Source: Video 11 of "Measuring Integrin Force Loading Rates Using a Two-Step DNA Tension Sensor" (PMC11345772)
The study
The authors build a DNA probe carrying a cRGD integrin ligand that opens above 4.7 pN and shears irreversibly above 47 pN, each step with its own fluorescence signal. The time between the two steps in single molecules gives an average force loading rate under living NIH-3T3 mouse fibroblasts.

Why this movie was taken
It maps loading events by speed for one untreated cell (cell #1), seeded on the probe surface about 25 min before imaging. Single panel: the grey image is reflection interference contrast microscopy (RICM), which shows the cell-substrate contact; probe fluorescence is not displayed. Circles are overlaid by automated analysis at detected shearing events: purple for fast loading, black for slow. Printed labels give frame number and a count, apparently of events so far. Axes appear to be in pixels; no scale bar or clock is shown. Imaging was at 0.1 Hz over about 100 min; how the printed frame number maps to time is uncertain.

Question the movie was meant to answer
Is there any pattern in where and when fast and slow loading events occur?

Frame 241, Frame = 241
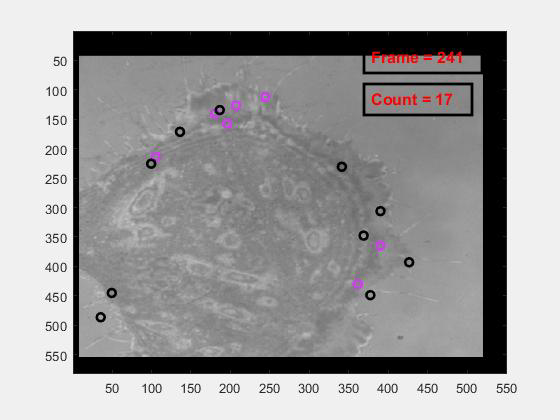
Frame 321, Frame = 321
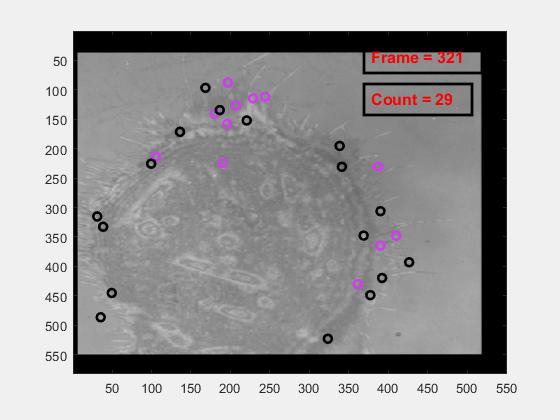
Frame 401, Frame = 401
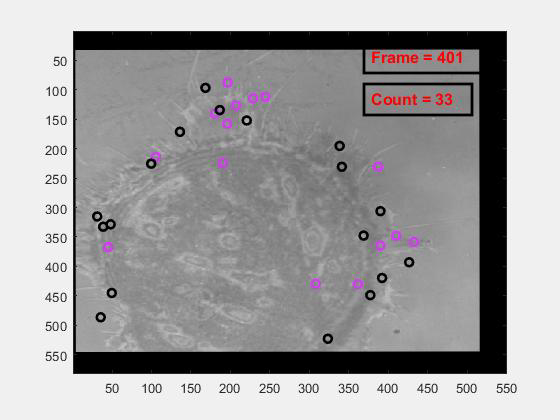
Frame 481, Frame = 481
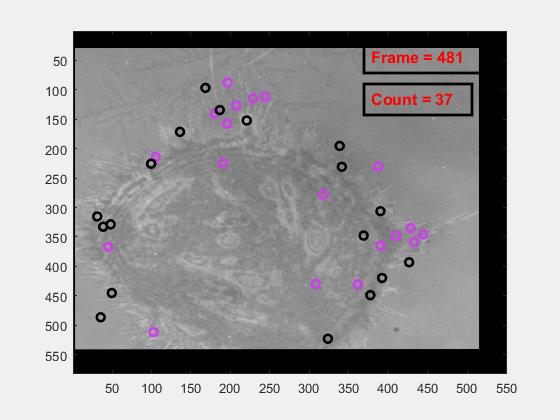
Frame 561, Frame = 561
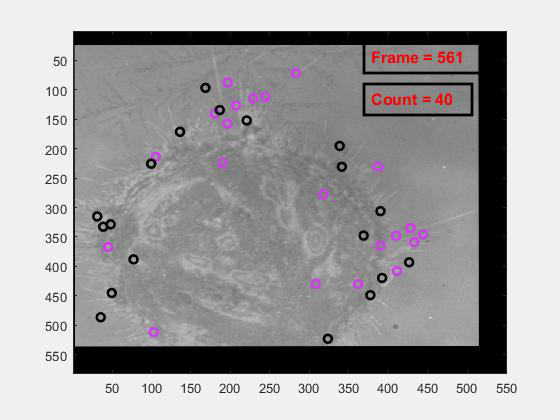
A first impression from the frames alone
Ruptures on the left flank step inward as that margin retreats. In order of appearance, the left-flank marks lie progressively deeper in the original footprint: one new by 289, one by 321, a fast one by 363, a slow one by 381 and another slow one by 509, while the left edge draws in and leaves thin processes. Probes that the cell had covered since early in the movie were thus still intact and sheared only when the margin approached. That argues that peak force travels with the edge, and that rim bias does not come only from fresh probes. The notes call this flank mainly slow but do not describe the ordering in depth.

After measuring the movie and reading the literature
Integrin pulling follows a retreating cell edge
On one retreating side of one fibroblast, single force sensors opened, and a few broke, in a band about 1 to 3 micrometres inside the moving edge, although at three of five breakage sites the cell had pressed closely on the surface only in the last 7 to 23 minutes.

First, what is missing: no second cell with a usable retreating flank was found among three others, no adhesion marker was imaged, and intact probes cannot be seen. This is one flank of one cell.

The observation holds. Five shears between frames 281 and 509 lie progressively further in, 5 of 5 by shear time. RICM kymographs show the margin entering view near frame 270 and drawing in. At their own times the shears lie 13-24 px inside this edge (9-26 px over three thresholds), about 1-3 um, and reshuffled times match that tightness in 0.8-2.5% of orders. The order is weaker by opening time, since Figure S24 shows the x=48 event had already opened near frame 319, and one mark is probably counted twice.

Openings in Video 3 are the stronger evidence. In three bands they move inward with rank correlations of 0.78, 0.62 and 0.53, and 92 of them sit a median of about 20 px inside the edge, tighter than shuffled. The effect is moderate: 70-79% fall in the near-edge band against 62-67% by shuffling. The advancing right flank shows no such trend; the interior shows an opposite one. Depletion, drift and field clipping do not readily explain a sweep of reversible openings.

The interpretation is only partly supported. That force loading accompanies the edge is likely here. But the claim that these were long-covered, waiting probes fails for 3 of 5 shears: their sites were RICM-bright, meaning arched membrane, until 38-136 frames (about 6-23 min) before shearing (10 s per frame from S24). A dark contact band travels just behind the margin, and 74 of 82 openings lie on dark substrate at the time, more than the 65 expected. New close contact may therefore supply fresh probes even under a retreating cell. It is not the whole story: 46 openings at sites already mostly dark still sweep inward (rho 0.43). Three shears deep in the cell also show that an approaching edge is not required. The source of force is untested, and 'peak' force was never measured.

The paper states peripheral bias and displays these marks in Figure 3d; its absence of pattern concerns loading rate. I found no analysis of depth against edge motion. Ensemble traction aligned to protrusion and retraction is known (PMC8942371). What remains is a modest single-molecule example of a moving force rim, with the age of contact unresolved.

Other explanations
1. Fresh close contact rather than edge proximity: probes under arched, RICM-bright membrane become reachable as the dark band arrives. For: 3 of 5 shear sites and dark-site enrichment. Against as sole cause: 2 of 5 shear sites and the 46-opening subset at early-dark sites. Likely contributes; about 35% that it explains most shears. It is compatible with, not exclusive of, a moving rim. 
2. Chance order of five selected marks: P 0.008-0.025, possible double count, post hoc flank; openings argue against it. About 8%. 
3. Depletion of outer probes with a static force field: some probes were sheared before imaging; but reversible openings sweep too. About 5%. 
4. Field clipping: the initial edge is the image boundary and sites must stay in view, hiding x below about 17; it cannot hide early deep events. About 5%. 
5. Drift: border shifts 11 display px left, opposite to the sweep. Under 3%. 
6. Photophysics: 22.6% of openings are bleaching by the paper's fit, which dilutes but should not follow an edge. S24 traces of the x=38 and x=48 events have raised donor signal until about frames 130 and 180, so 'closed since the start' is not clean for them.

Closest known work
PMC11345772 (source, opened): same cell and marks, peripheral bias stated and displayed; does not track depth against the moving edge or contact history. PMC8942371 (opened at passages), nearest independent paper: traction force and Rac1/RhoA activity aligned to local edge protrusion and retraction; differs in using ensemble traction on gels, short cycles and no single-integrin probes. Left as new: single-probe events tracking one retreating margin. Not opened: PMC2581916 (edge velocity and traction in spreading), PMC5109487 (tension outside focal adhesions), PMC11950791 (loading rate review).

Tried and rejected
The first version of this report said sites had been covered for 47-85 min and so fresh probes were excluded; the contact-history test went against that for 3 of 5 shear sites and it is withdrawn. Whole-cell segmentation failed. Row-wise edge detection jumps at y about 330 and 369. First kymograph had a wrong vertical offset (redone in 21). First opening detector over-counted (replaced in 22). Interior control was not flat. Fast versus slow (1 to 4) is too few to test. Missing tests: a second retreating cell, an adhesion marker, and imaging of intact probes before the edge passes; none can be done with these movies.

